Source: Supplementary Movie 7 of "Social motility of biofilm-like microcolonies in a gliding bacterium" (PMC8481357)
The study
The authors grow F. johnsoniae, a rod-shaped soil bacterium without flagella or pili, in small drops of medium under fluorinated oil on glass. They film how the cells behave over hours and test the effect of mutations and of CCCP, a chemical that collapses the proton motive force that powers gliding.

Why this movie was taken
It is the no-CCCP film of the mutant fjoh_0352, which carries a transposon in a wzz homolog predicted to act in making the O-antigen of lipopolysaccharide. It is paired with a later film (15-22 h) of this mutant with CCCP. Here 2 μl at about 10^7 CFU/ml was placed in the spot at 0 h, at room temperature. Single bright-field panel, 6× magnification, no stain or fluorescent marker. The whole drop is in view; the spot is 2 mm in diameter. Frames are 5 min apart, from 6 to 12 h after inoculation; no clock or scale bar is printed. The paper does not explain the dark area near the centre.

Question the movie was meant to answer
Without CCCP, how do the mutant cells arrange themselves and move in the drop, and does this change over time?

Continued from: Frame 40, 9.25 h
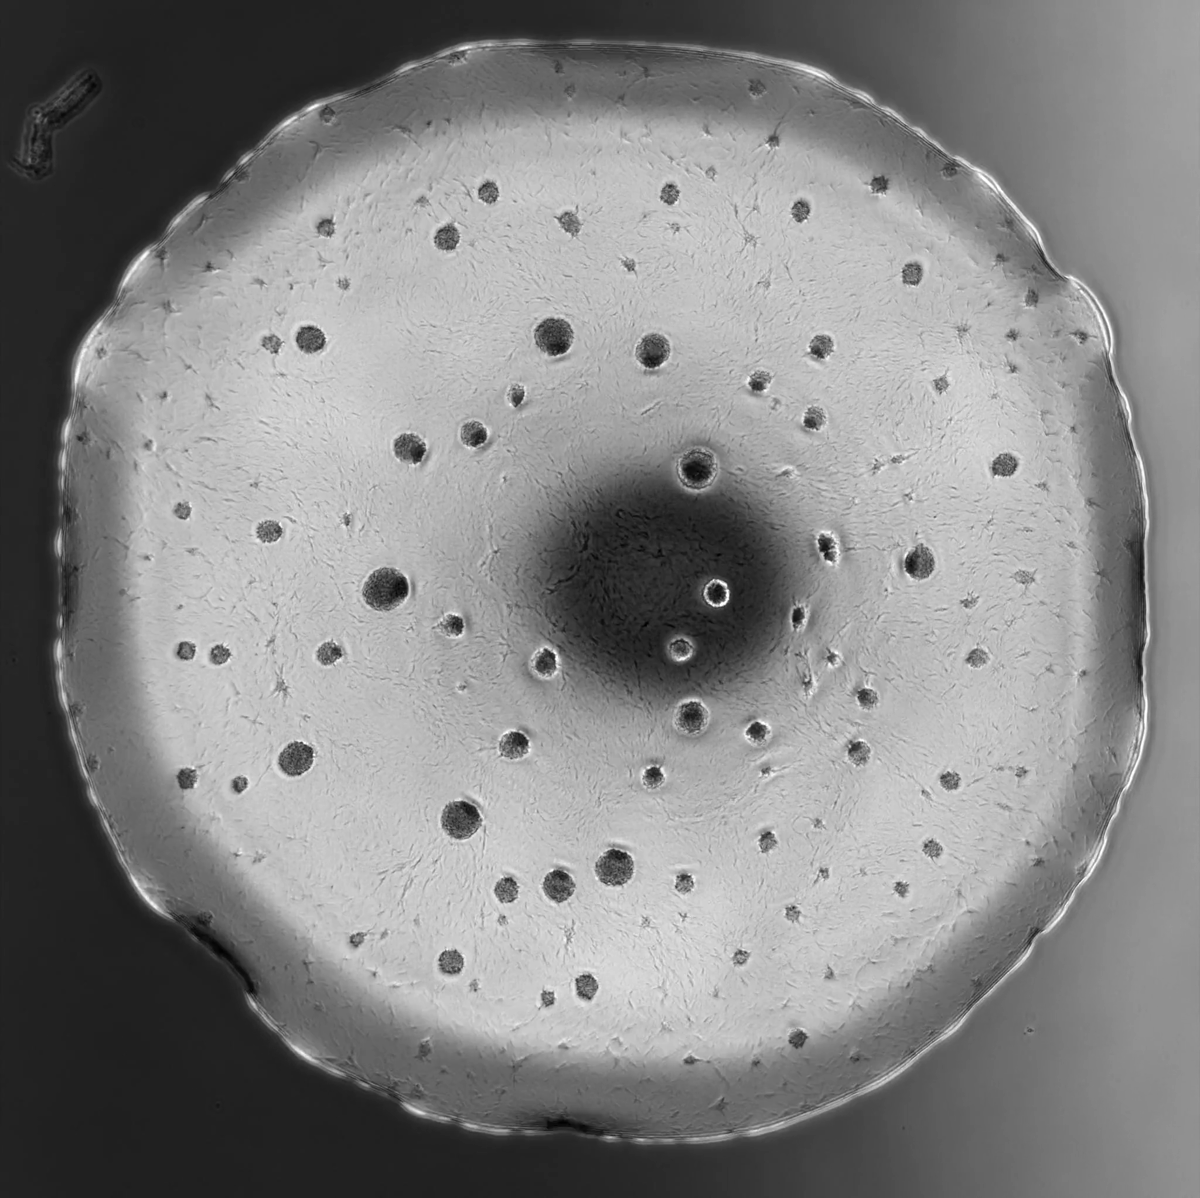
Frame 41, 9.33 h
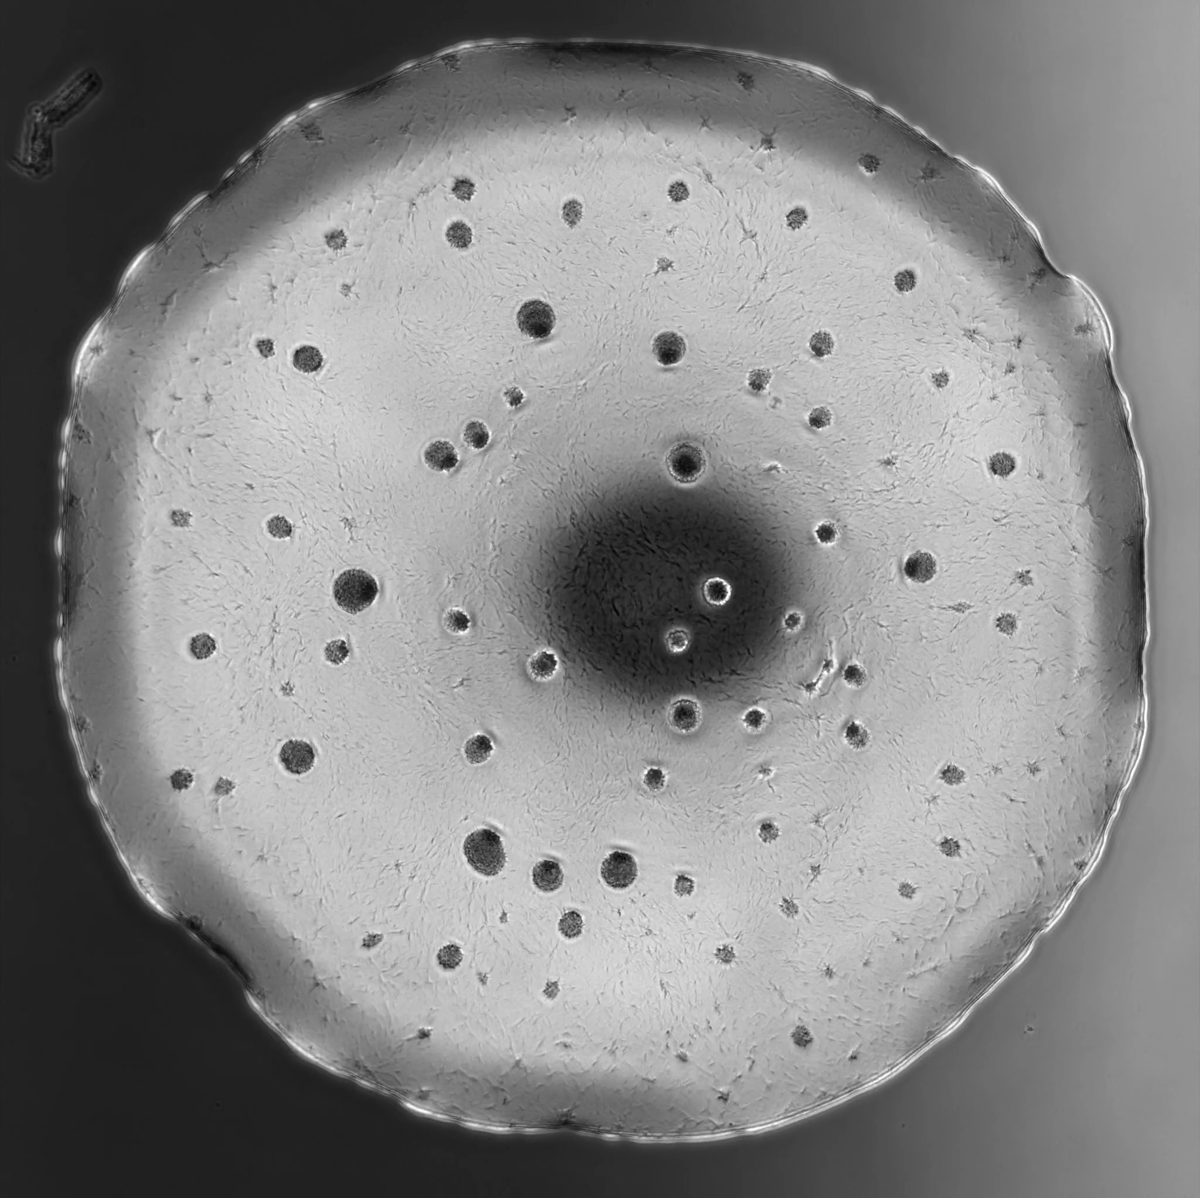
The microcolonies keep fusing as they travel, and one merger is caught before it has rounded up. On the side where fusions have been frequent, the large body outward from the dark centre and a smaller neighbour, about 150 µm apart at 9.25 h, are replaced near their midpoint by one oval mass about 75 by 90 µm, stretched along the line joining them. Both had to cover roughly 70-80 µm in five minutes, and the smooth oval probably shows attached cells still sliding into a rounder packing. A smaller pair nearer the rim has also become one body.

A nearby smaller microcolony probably moves inward about 120 µm, more than twice the pace I gave earlier but still slower than reported single-cell gliding. The largest body goes about 55 µm outward while another moves inward until it almost touches its neighbour, so local traction still fits better than one uniform current. Abundant rods and small outer stars remain, with no sign of dispersal.

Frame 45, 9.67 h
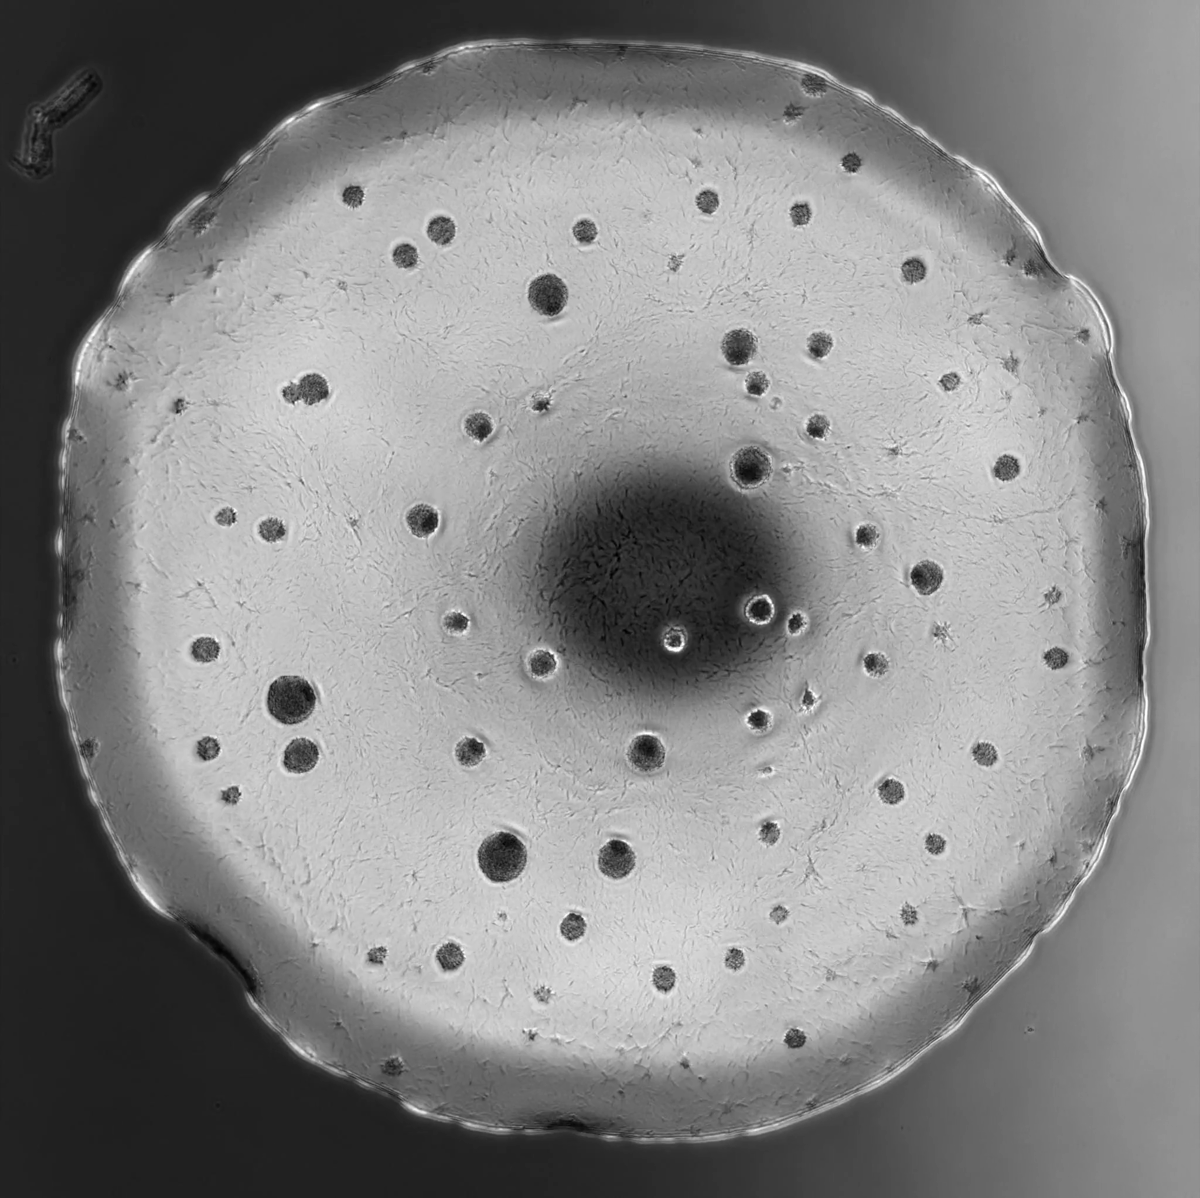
The microcolonies keep fusing, but nearness does not guarantee it. The oval mass takes in its neighbour by 9.42 h and is then a round body about 90 µm across. The largest body meets a smaller one and has absorbed it by 9.50 h. A third pair below the dark centre joins by 9.58 h, and a smaller outer pair is caught at 9.67 h with a notch between its partners, before the cells have rearranged into one sphere. By contrast, a near-touching pair beside the centre separates to about 200 µm, so coarsening probably needs firm adhesive contact that outlasts the pull on each partner.

Travel is uneven: the largest body covers over 100 µm in each of two successive five-minute steps, then slows to about 30 µm. Two bodies above the centre move the same way by about 120 µm, which a local current could explain, but small neighbours barely shift; they may be better anchored. Abundant rods still remain.

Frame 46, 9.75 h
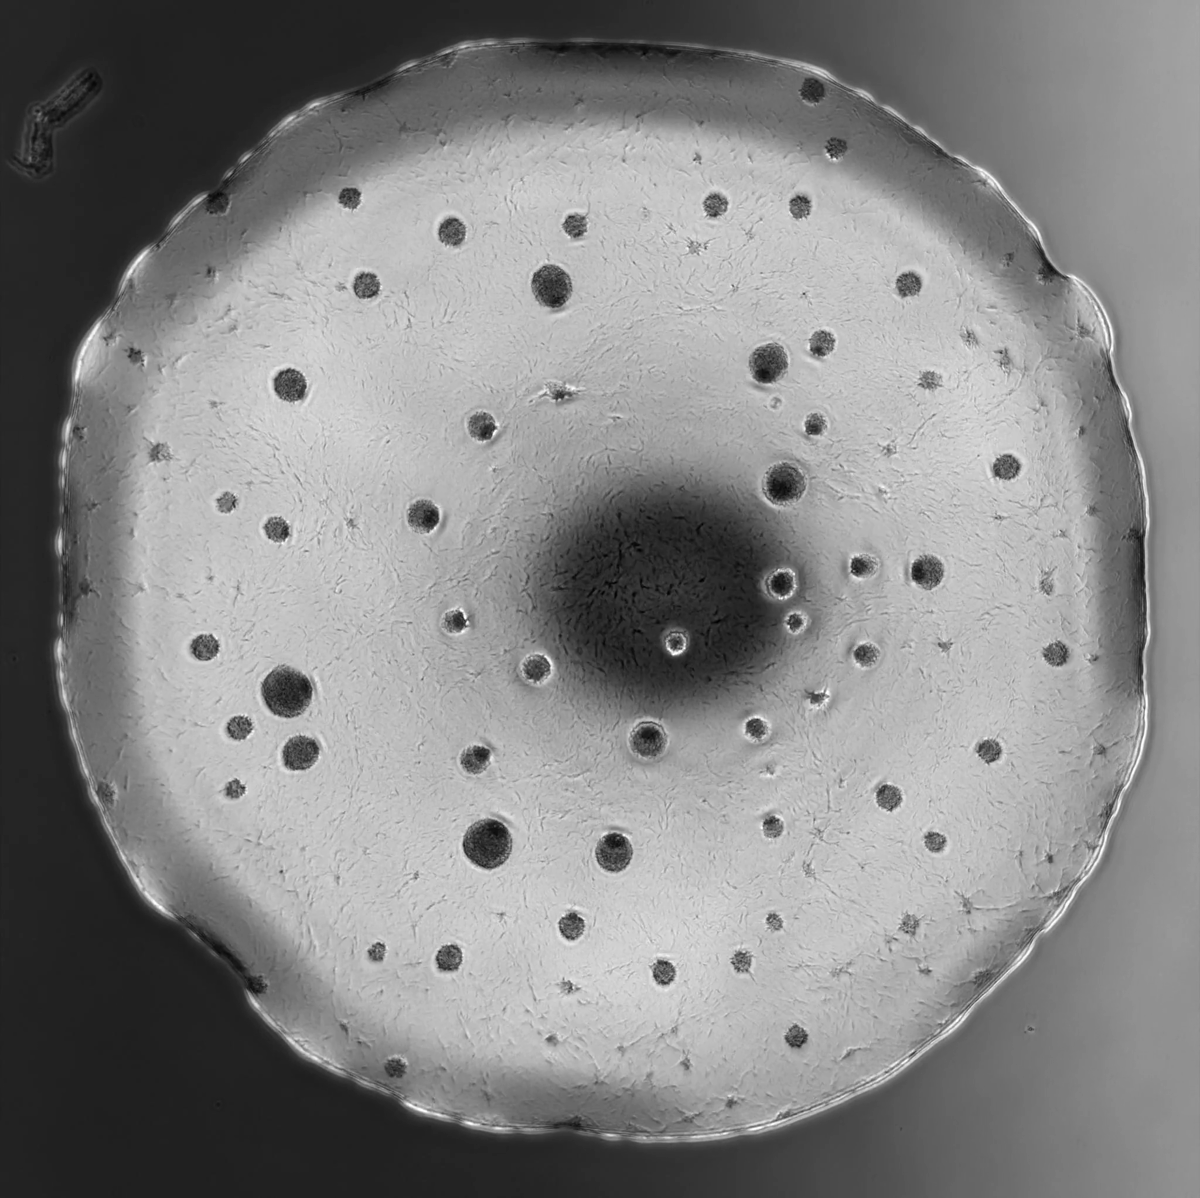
The microcolonies keep rounding and fusing, and the fate of the notched outer pair supports the rearrangement idea. Its partners have become one smooth body about 60 µm across within five minutes, so attached cells probably slid past one another until the boundary vanished. Above and outward from the dark centre, two close neighbours are replaced by one slightly oval mass about 70 µm across, probably still rounding.

Contact remains a contest between pulls. Toward the upper rim, a close pair separates from about 80 to 185 µm, while near the largest bodies a small microcolony moves about 70 µm toward its big neighbours, which shift only slightly. Such different motions between neighbours fit local traction better than a shared current.

Just above the dark centre, a small compact cluster has become ragged and drawn out, with rods projecting. It may be recruiting cells or loosening; one frame cannot tell. Small stars persist in the margin.

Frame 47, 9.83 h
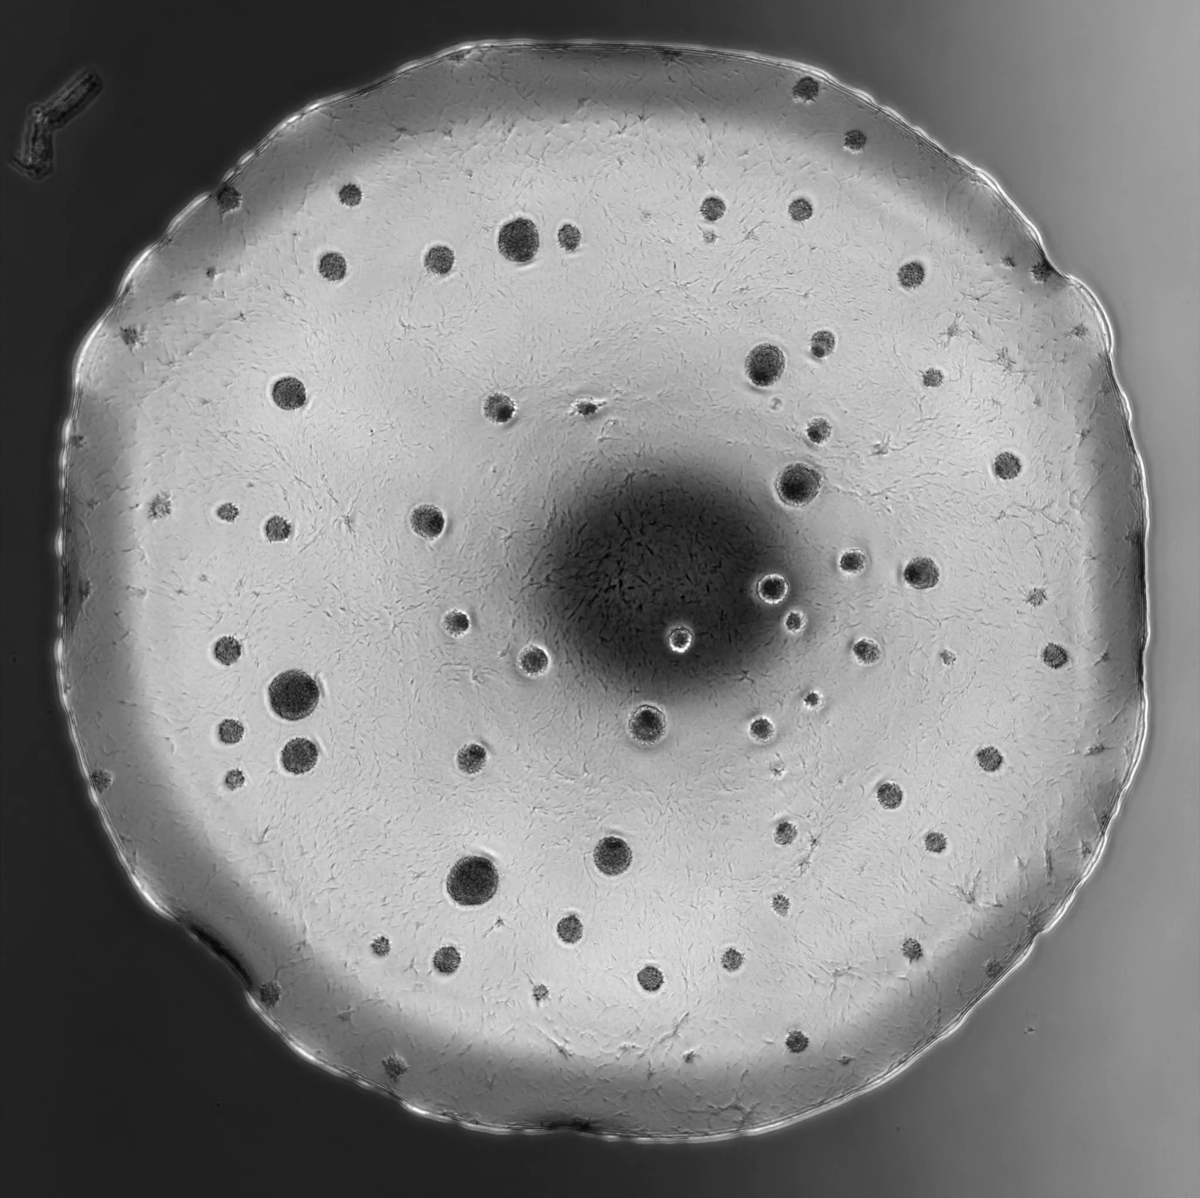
The microcolonies mainly travel and tighten over this interval, with no clear new fusion. The two largest bodies, each about 95 µm across, barely change in size; one moves about 70 µm outward while the other shifts about 15 µm and still has not joined its close neighbour. Sudden jumps in size therefore need a meeting with another cluster, though five minutes is too short to show slow growth by rod capture or division.

Toward the upper rim, a large microcolony covers about 100 µm outward and closes on a smaller one that hardly moves, while another nearby heads inward by about 55 µm. These opposing paths again favour local pulling by gliding cells over a shared current.

Small clusters are compacting. Just below and to the side of the dark centre, a ragged star draws in its projecting rods to become a small rounded body. The drawn-out cluster above the centre is probably the smaller, tighter one now slightly farther along, so it didn't fully disperse, though it may have shed some rods. Many free rods remain.

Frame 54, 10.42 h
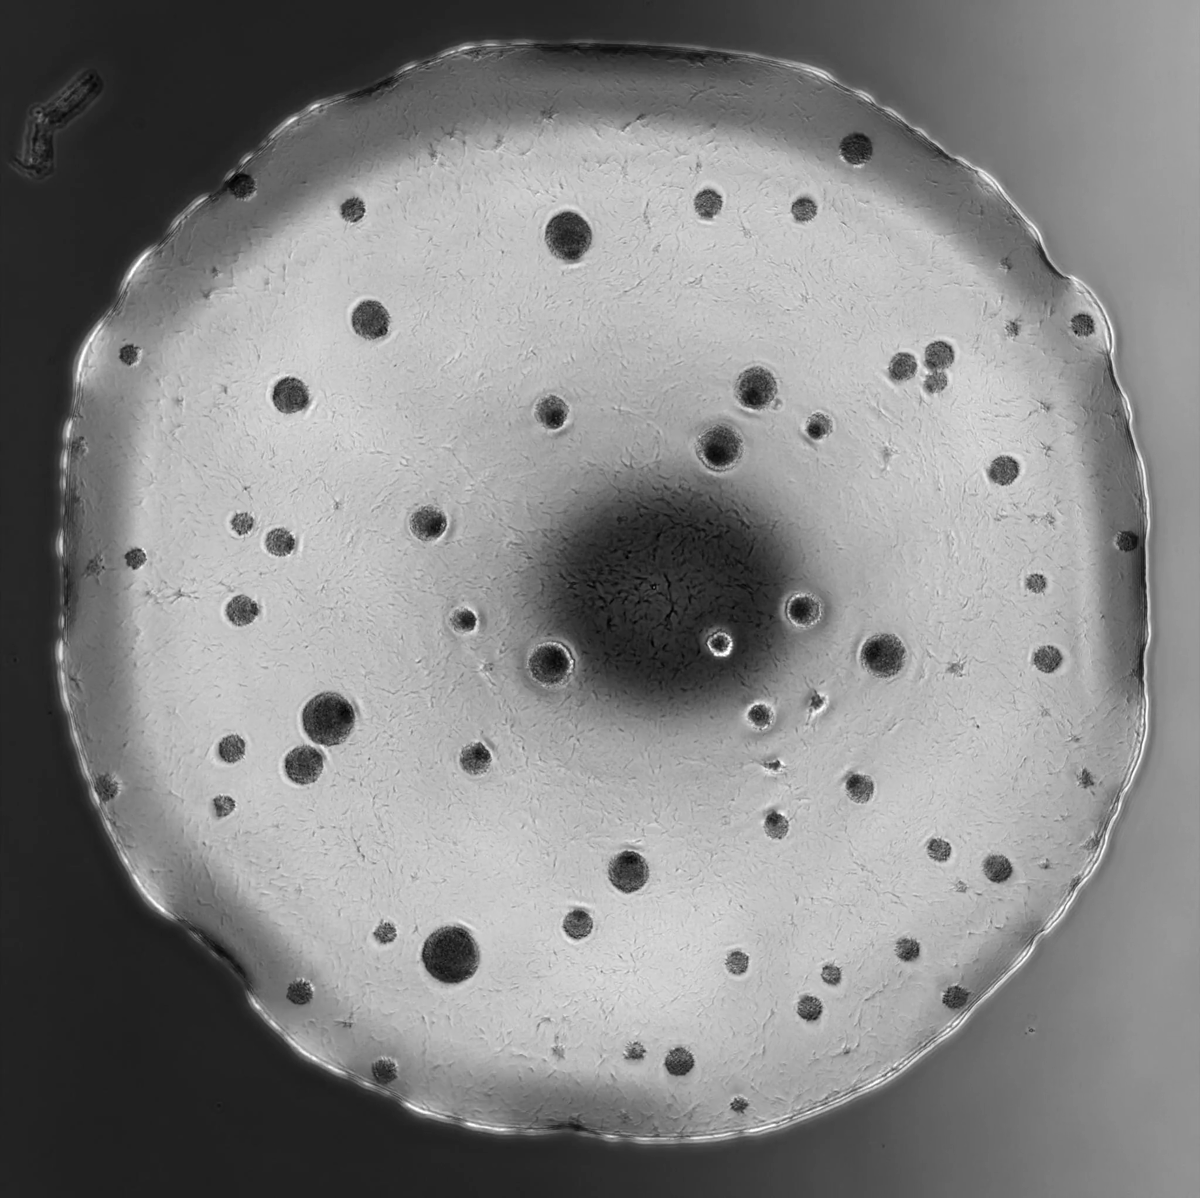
The microcolonies enter another burst of fusion, with at least six mergers across the drop. Below the dark centre, one travels about 55 µm per five-minute step toward a neighbour that shifts less. They form a two-lobed mass by 10.17 h and a round body about 80 µm across by 10.25 h, again consistent with attached cells sliding past one another. Three bodies beside the dark centre are probably replaced by one by 10.17 h.

Unequal partners also join: the largest microcolony moves outward and by 10.33 h has absorbed a small one, reaching about 105 µm. Its long-separated rival now touches its neighbour without fusing, and a trio newly assembles toward the upper right rim, so more mergers are likely.

The ragged cluster above the centre comes alongside its rounder neighbour by 10.00 h and was probably absorbed. Several marginal stars have compacted, while many free rods remain.

